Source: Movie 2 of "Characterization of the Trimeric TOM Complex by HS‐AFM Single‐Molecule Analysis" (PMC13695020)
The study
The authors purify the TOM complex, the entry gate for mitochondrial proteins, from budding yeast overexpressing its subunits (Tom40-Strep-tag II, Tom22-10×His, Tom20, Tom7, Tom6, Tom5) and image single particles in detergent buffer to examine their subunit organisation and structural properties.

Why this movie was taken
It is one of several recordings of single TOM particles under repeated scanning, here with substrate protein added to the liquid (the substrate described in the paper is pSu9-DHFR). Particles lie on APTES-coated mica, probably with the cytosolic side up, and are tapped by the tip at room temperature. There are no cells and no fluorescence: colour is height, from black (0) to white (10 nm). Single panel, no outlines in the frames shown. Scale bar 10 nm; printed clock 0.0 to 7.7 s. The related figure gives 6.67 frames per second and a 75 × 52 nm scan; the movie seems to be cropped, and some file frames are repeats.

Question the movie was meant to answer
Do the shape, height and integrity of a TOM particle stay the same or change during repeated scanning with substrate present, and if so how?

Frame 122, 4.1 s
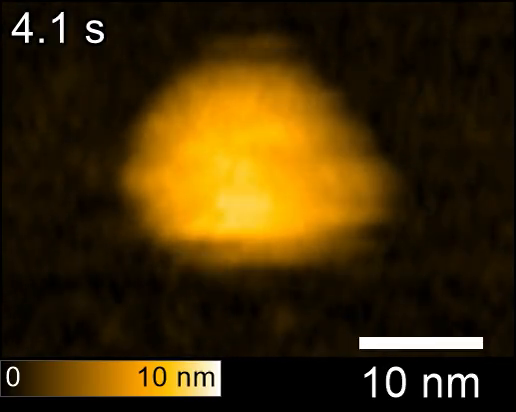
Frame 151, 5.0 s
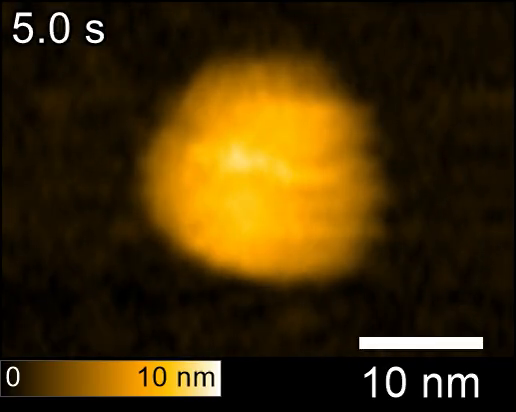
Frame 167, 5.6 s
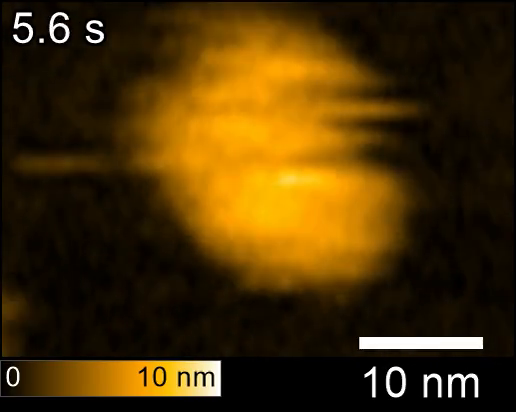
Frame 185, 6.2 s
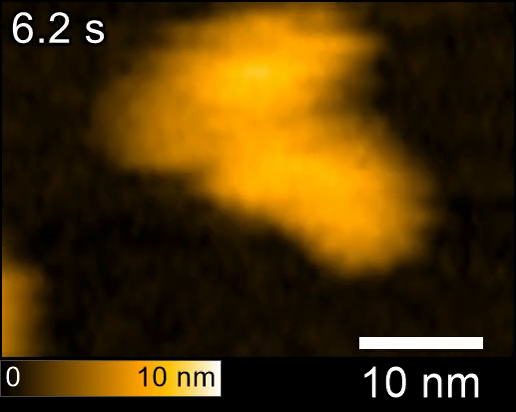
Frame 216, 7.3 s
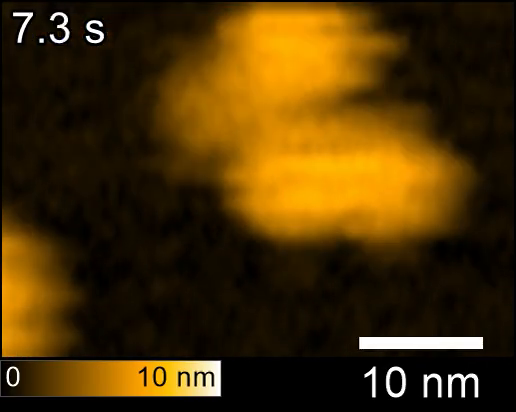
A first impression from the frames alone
Compact TOM particle opens through a C-shape into two tall, connected lobes. Seen: a dome held for about 5 s frays at 5.3 s, is notched at 5.5-5.6 s, C-shaped at 5.8 s and bent and elongated by 6.2 s. Both portions stay about 7 nm high. Inference: neither part flattens to the height expected of loose chain, so modules hinging apart fits better than unfolding. The one-sided notch suggests that one interface gives way while another holds, which is different from simultaneous dissociation. Known: Tom22 ties Tom40 barrels together, and different TOM oligomers have been reported. Caution: the opening starts on a flank that is ragged along the scan lines, so tip drag could drive it.

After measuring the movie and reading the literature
Protein import gate splits apart under AFM tip
In one movie, a single purified TOM particle that had stayed rounded for about five seconds indented on one side and split into a smaller and a larger lobe that stayed touching and mostly about 7 nm tall, which matches the scan-driven break-up of a trimer that the authors already describe.

The TOM complex is the gate through which mitochondrial proteins enter. One purified particle is tapped by an AFM tip with substrate in the liquid. The first reader saw a compact dome open through a C-shape into two tall, connected lobes.

What cannot be tested comes first. Whether the tip sets the opening side needs retrace scans, other scan directions and several forces; whether one interface yields first needs crosslinks. The file has none. The notch faced right, along the scan lines, in 13 of 15 open scans, which counts against reading the side as biology.

The event itself is there, in one particle. The outline is convex in 36 of 36 scans and then open in 15 of 15, whichever of four height cuts is used. The largest concavity grows from at most 3.3 to 29.6 nm2 within three scans and the long axis from 18 to 25 nm. Volume is kept during opening. The movie ends with a 7.3 nm lobe and a larger 6.8 nm lobe joined by a 4.9 nm saddle.

Some measurements do not fit the simple picture. Height sinks from 8.7 to 7.5 nm before opening. Volume dips to 1131 nm3 at frame 198, when the upper lobe reads 4.7 nm; it recovers, so I infer movement during the scan. A third low shoulder is present, and the lobe volumes are nearer 1.4:1 than 2:1. Modules coming apart still fits better than unfolding, but dimer and monomer are the authors' labels, not something resolved here.

The same sequence was seen in 0 of 5 other movies. Looser relatives exist: lobes separate in Movies 1 and 4, Movie 3 elongates, Movie 5 stays round, and Movie 6 shows a downward notch that closes again. Notch sides in Movie 1 are mixed, so notches need not face right, though that says little about this particle. The link to the side lobe is loose: its added volume had gone nearly two seconds earlier.

The paper reports this as a central result. Movie 2 is captioned as dissociation of the trimer into a dimer and a monomer during substrate addition, and the text attributes it to repeated tapping. It says this is not the physiological transition. Tip-driven breakage is known elsewhere. Figure images could not be opened, so Fig 2C may already show the C-shape.

At most, the one-sided stage is an undescribed detail of a described process, seen once.

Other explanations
1. Two particles merely adhering. For: two lobes at the end; other particles nearby. Against: the dome (about 18 x 17 nm, 1363 nm3) lies within the paper's 1100-1700 nm3 for ten representative trimers, though by a different volume method, and shows no seam. About 0.07.
2. Unfolding or flattening. For: upper lobe 4.7-5.5 nm in frames 198, 207, 212; slow height loss before opening. Against: it recovers to 6.5-7.3 nm. About 0.05.
3. Scan artefact only. For: streaks, rightward notch in 13 of 15, centroid shift of about 3 nm. Against: open in 15 of 15 scans at all four cuts; in Movie 1, particles wholly in frame had notches right/up/left/down of 63/43/47/10 (of 163), 39/69/51/19 (178), 39/32/26/7 (104) and 24/63/44/14 (145) in four settings; Movie 6 notch faces down. About 0.08 as sole cause. These are other particles and other scans, so they show only that notches need not face right.
4. Substrate-driven opening at the side-lobe flank. For: the lobe joined that flank, volume rising from about 1270 to 1540 nm3; authors say break-up seemed more frequent with substrate. Against: volume was back to 1250-1280 nm3 by 3.4-3.5 s, nearly 2 s earlier; bulge at mostly -3 to -28 degrees against notch at +8 to +20; Movie 1 breaks without substrate. About 0.1 as a contributor; one event cannot test it.

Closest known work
Nearest opened: PMC13695020 (source) - same movie, event and interpretation. Left as new at most: the one-sided C-shaped stage and the per-scan height, volume and notch measurements for one particle.
PMC9052162 (opened, passages): review of TOM dimer/trimer interconversion; biochemical, not scan-driven.
PMC7496922 (opened, passages): HS-AFM tip breaks streptavidin-biotin, dependent on line rate and set point; other molecule, same tip effect.
Not opened: Araiso et al. 2019 (cited in the source as earlier HS-AFM of TOM trimers tending to dissociate); PMC5684232 and PMC10823521 (search openings only: stepwise HS-AFM disassembly of proteasome alpha7 and nucleosomes).

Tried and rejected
Splicing: repeats are display padding of 52 scans. Flattening: not supported overall, though three scans read low. Height-cut choice: opening holds at all four cuts; the side does not hold at 5 nm (7 of 15). Drag as sole setter of the side: Movie 1 and 6 notches vary, but Movie 1's earlier measure (88/60/60/12 of 220) included edge-touching frames, so it was rerun on frames with the particle wholly in view; ranking of sides still changes with the cut, and down is always rarest. Edge jitter: left 0.34, right 0.40 nm while compact; Movie 1 left 0.66, right 1.18, so the right edge is rougher in both. A larger script that also measured Movie 4 volumes returned nothing; Movie 4 is judged by eye only. Side-lobe link: loose.

